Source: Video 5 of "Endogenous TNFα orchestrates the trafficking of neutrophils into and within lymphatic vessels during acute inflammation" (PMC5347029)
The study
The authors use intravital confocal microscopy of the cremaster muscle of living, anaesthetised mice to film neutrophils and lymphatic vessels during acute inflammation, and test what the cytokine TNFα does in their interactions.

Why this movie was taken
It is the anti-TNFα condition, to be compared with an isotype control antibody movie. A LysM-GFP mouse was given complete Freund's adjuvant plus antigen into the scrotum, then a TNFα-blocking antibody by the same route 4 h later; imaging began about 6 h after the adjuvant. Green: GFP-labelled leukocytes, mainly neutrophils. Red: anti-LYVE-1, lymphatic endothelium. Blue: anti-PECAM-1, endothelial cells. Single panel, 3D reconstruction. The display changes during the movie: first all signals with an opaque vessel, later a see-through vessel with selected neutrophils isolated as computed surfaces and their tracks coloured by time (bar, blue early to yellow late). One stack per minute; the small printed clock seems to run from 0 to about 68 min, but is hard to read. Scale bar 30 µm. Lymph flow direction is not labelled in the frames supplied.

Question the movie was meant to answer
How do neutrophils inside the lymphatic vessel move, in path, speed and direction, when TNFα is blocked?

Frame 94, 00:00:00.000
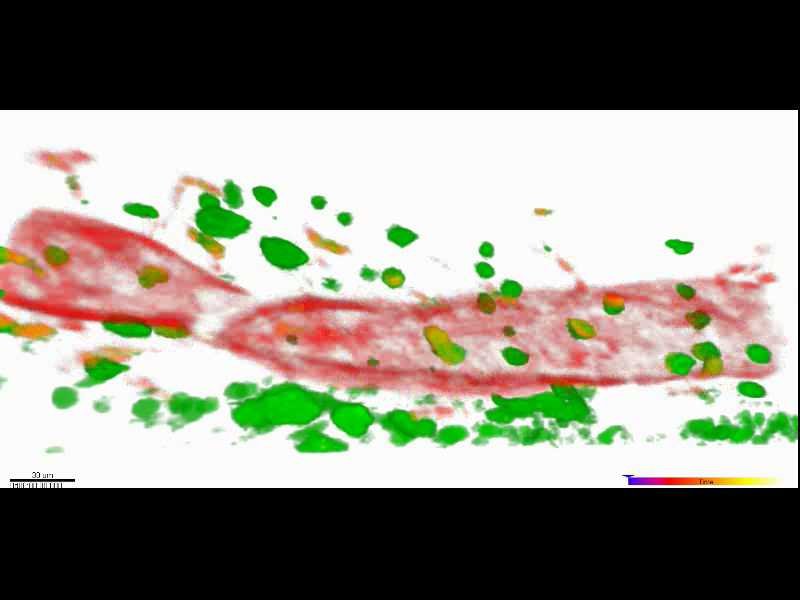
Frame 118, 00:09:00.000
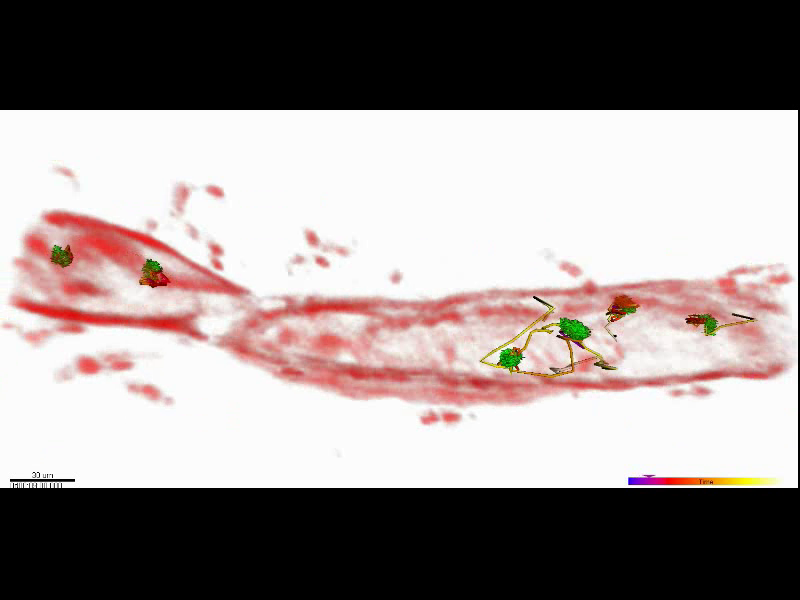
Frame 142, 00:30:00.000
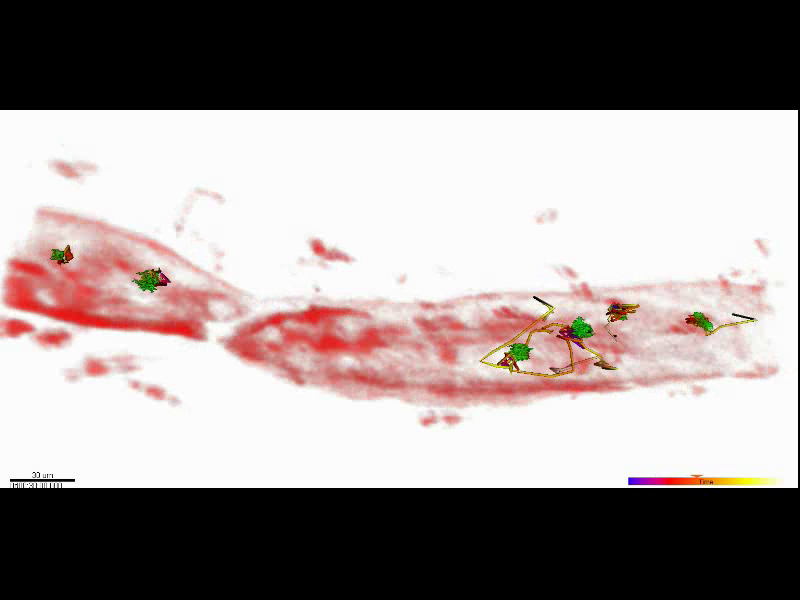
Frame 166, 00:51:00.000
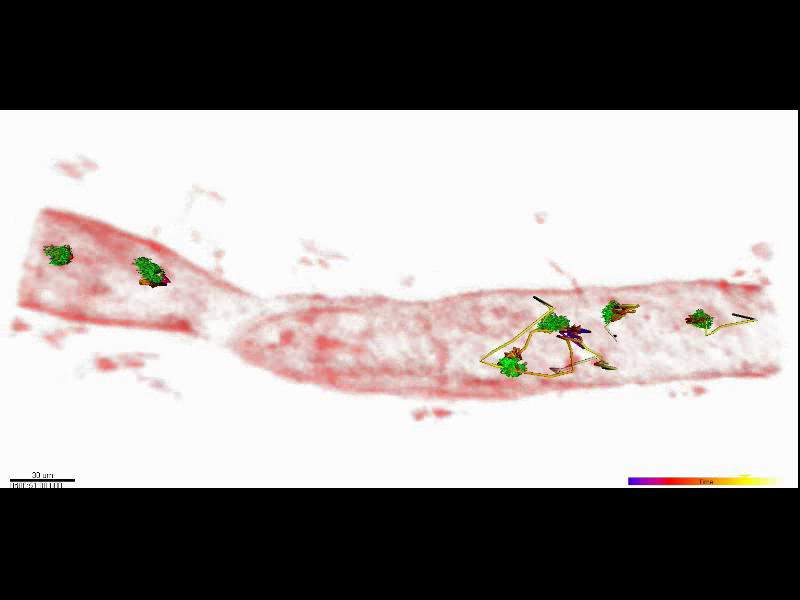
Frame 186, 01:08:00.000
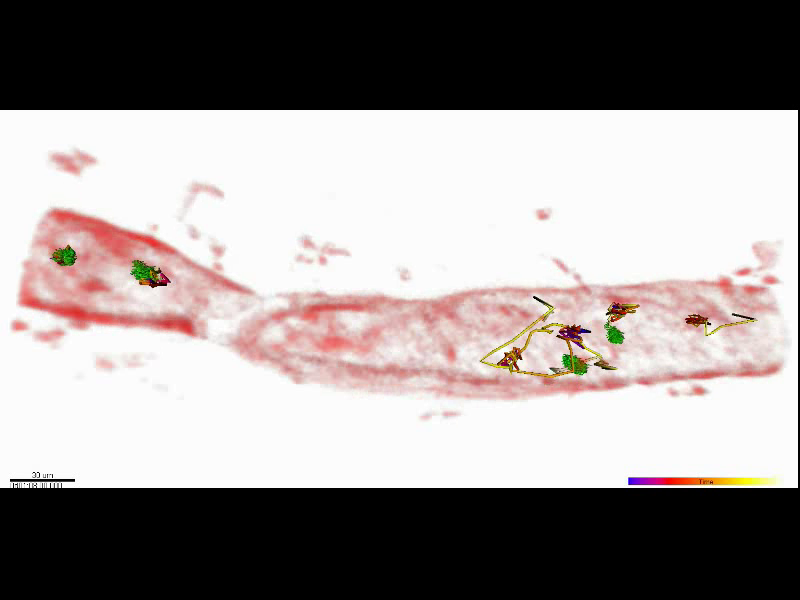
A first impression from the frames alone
Apparent reversals at the vessel edge could be crawling around the tube. Seen: the longest excursions mostly cross the vessel, and several turns occur close to an edge of its outline, after which the cell runs along the edge or returns inward. Geometry: a cell following the inner wall around a cylinder reverses its projected sideways direction at the edge without turning. Inference: part of the 'meandering' could be persistent circumferential or helical crawling. TNFα blockade would then alter alignment with the vessel axis more than persistence itself.

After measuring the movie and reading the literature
Neutrophils may partly crawl around a lymphatic's wall
One sideways turn of a white blood cell inside a lymph vessel may be the cell following the curved wall around, but the two far-moving cells also truly reverse along the vessel, so wall-following does not explain away their loss of direction.

The deciding test, unrolling x, y and z positions in both conditions, cannot be run: the movie is one fixed view without depth values. What follows rests on two long-moving cells in one movie.

Neutrophils in a lymphatic crawl on a curved wall, so a view from one side can mistake going around the tube for turning back. The first reader asked whether this explains the meandering under TNFα blockade.

The edge turns are only partly there. One cell climbs to the upper outline, touches it at frame 173 and returns. Cells near the lower side stop at about four-fifths of the width. Of five sideways turns above the noise, two lie near an edge, one is borderline and two are well inside. General drift is small, but a local jolt at frame 172 exaggerates the steps around the upper turn.

Rendering order gives some depth. At that upper turn the cell covers its own track going up (frame 171) and seems to lie behind it coming back (frame 178), as if it moved from near to far wall. This is one of five turns, judged by eye; the automatic count, cluttered by other tracks, does not confirm it. Two of four displacement arrows point away from the viewer, but one depends on a disputed link and the other belongs to a cell without an edge turn. On the lower side, cells at two times lie at different depths, yet by the authors' linking they are different cells, because two cells met at frames 158-159. I infer an even chance that the upper turn is a wrap.

The larger claim does not follow. Projecting a tube can reverse only the sideways coordinate. Both long-moving cells also reverse along the vessel, near frames 169, 172 and 184 whichever way they are linked, with net over total along-axis travel of 0.20 and 0.01, jitter included. Unrolling would leave those reversals. Looping paths also appear in isotype controls. No comparison between conditions was possible, and TNFα's role here is untested.

The source paper already pictures the core fact: Fig. 1f follows a neutrophil across a TNF-stimulated vessel with cross-sections placing it on different sides. Fig. 5b plots X and Y displacement only, and I found no unrolled analysis in the passages read. Unwrapping of tracks is a published method.

Verdict: wall-following is already in the paper and may account for a turn here; it is unlikely to account for the loss of direction.

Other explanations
(a) True turning on one wall. For: 2 of 5 sideways turns interior, three along-axis reversals that survive either linking, automatic occlusion count at the upper turn inconclusive. Against: by-eye depth order at the upper turn. 35% as the account of all edge turns; certainly part of the motion.
(b) Track-identity error. For: two cells merge at frames 158-159 (507-530 px blob, about 300-450 px for one) and the authors' arrows exchange their sites. Against: the upper turn (169-178) comes later and is unaffected. I cannot tell which linking is right; 35% that the authors' is swapped.
(c) Tissue motion or one-minute sampling. For: local +26 px shift at frame 172, single steps of 40-50 px. Against: the approach and return last several frames. 10% as the whole cause of the upper turn.
(d) Detached cell carried by lymph. For: steps of about 18-24 µm/min. Against: cells linger for minutes at fixed sites. 10%.

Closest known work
PMC5347029 (source, opened in passages): nearest. Same tissue and cells; Fig. 1f already shows a neutrophil on different sides of the lumen under TNF. Differs: no cross-sections under TNFα blockade, no unrolling. PMC4963212 (opened in passages): unwrapping tracks on curved surfaces beats x-y projection for detecting bias and persistence; same warning and remedy, in zebrafish and Drosophila. PMC8161367 (opened, two passages): review of intraluminal crawling then detachment; no circumferential analysis in those passages. PMC6440485, PMC8393351, PMC6426755 (abstract openings only). Left as new: at most one probable wrap-around turn under TNFα blockade, a further example of Fig. 1f.

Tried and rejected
First registration stuck at zero shift because the mask dominated; replaced by template matching. Automatic track/cell occlusion score was inconclusive, including at the upper turn; one track segment and enlarged frames were used, the latter by eye. Red tint of cells as near/far cue: changes with display and cannot separate walls. Outline-based turns in C, D and the left-chamber cells: jitter-sized, rejected. Automatic linking in other movies was fragmentary (s4: one fragment, axial net/total 0.49; s6: 0.32-0.98; s7: 0.18-0.26; s8 not measured), so no group comparison is claimed.

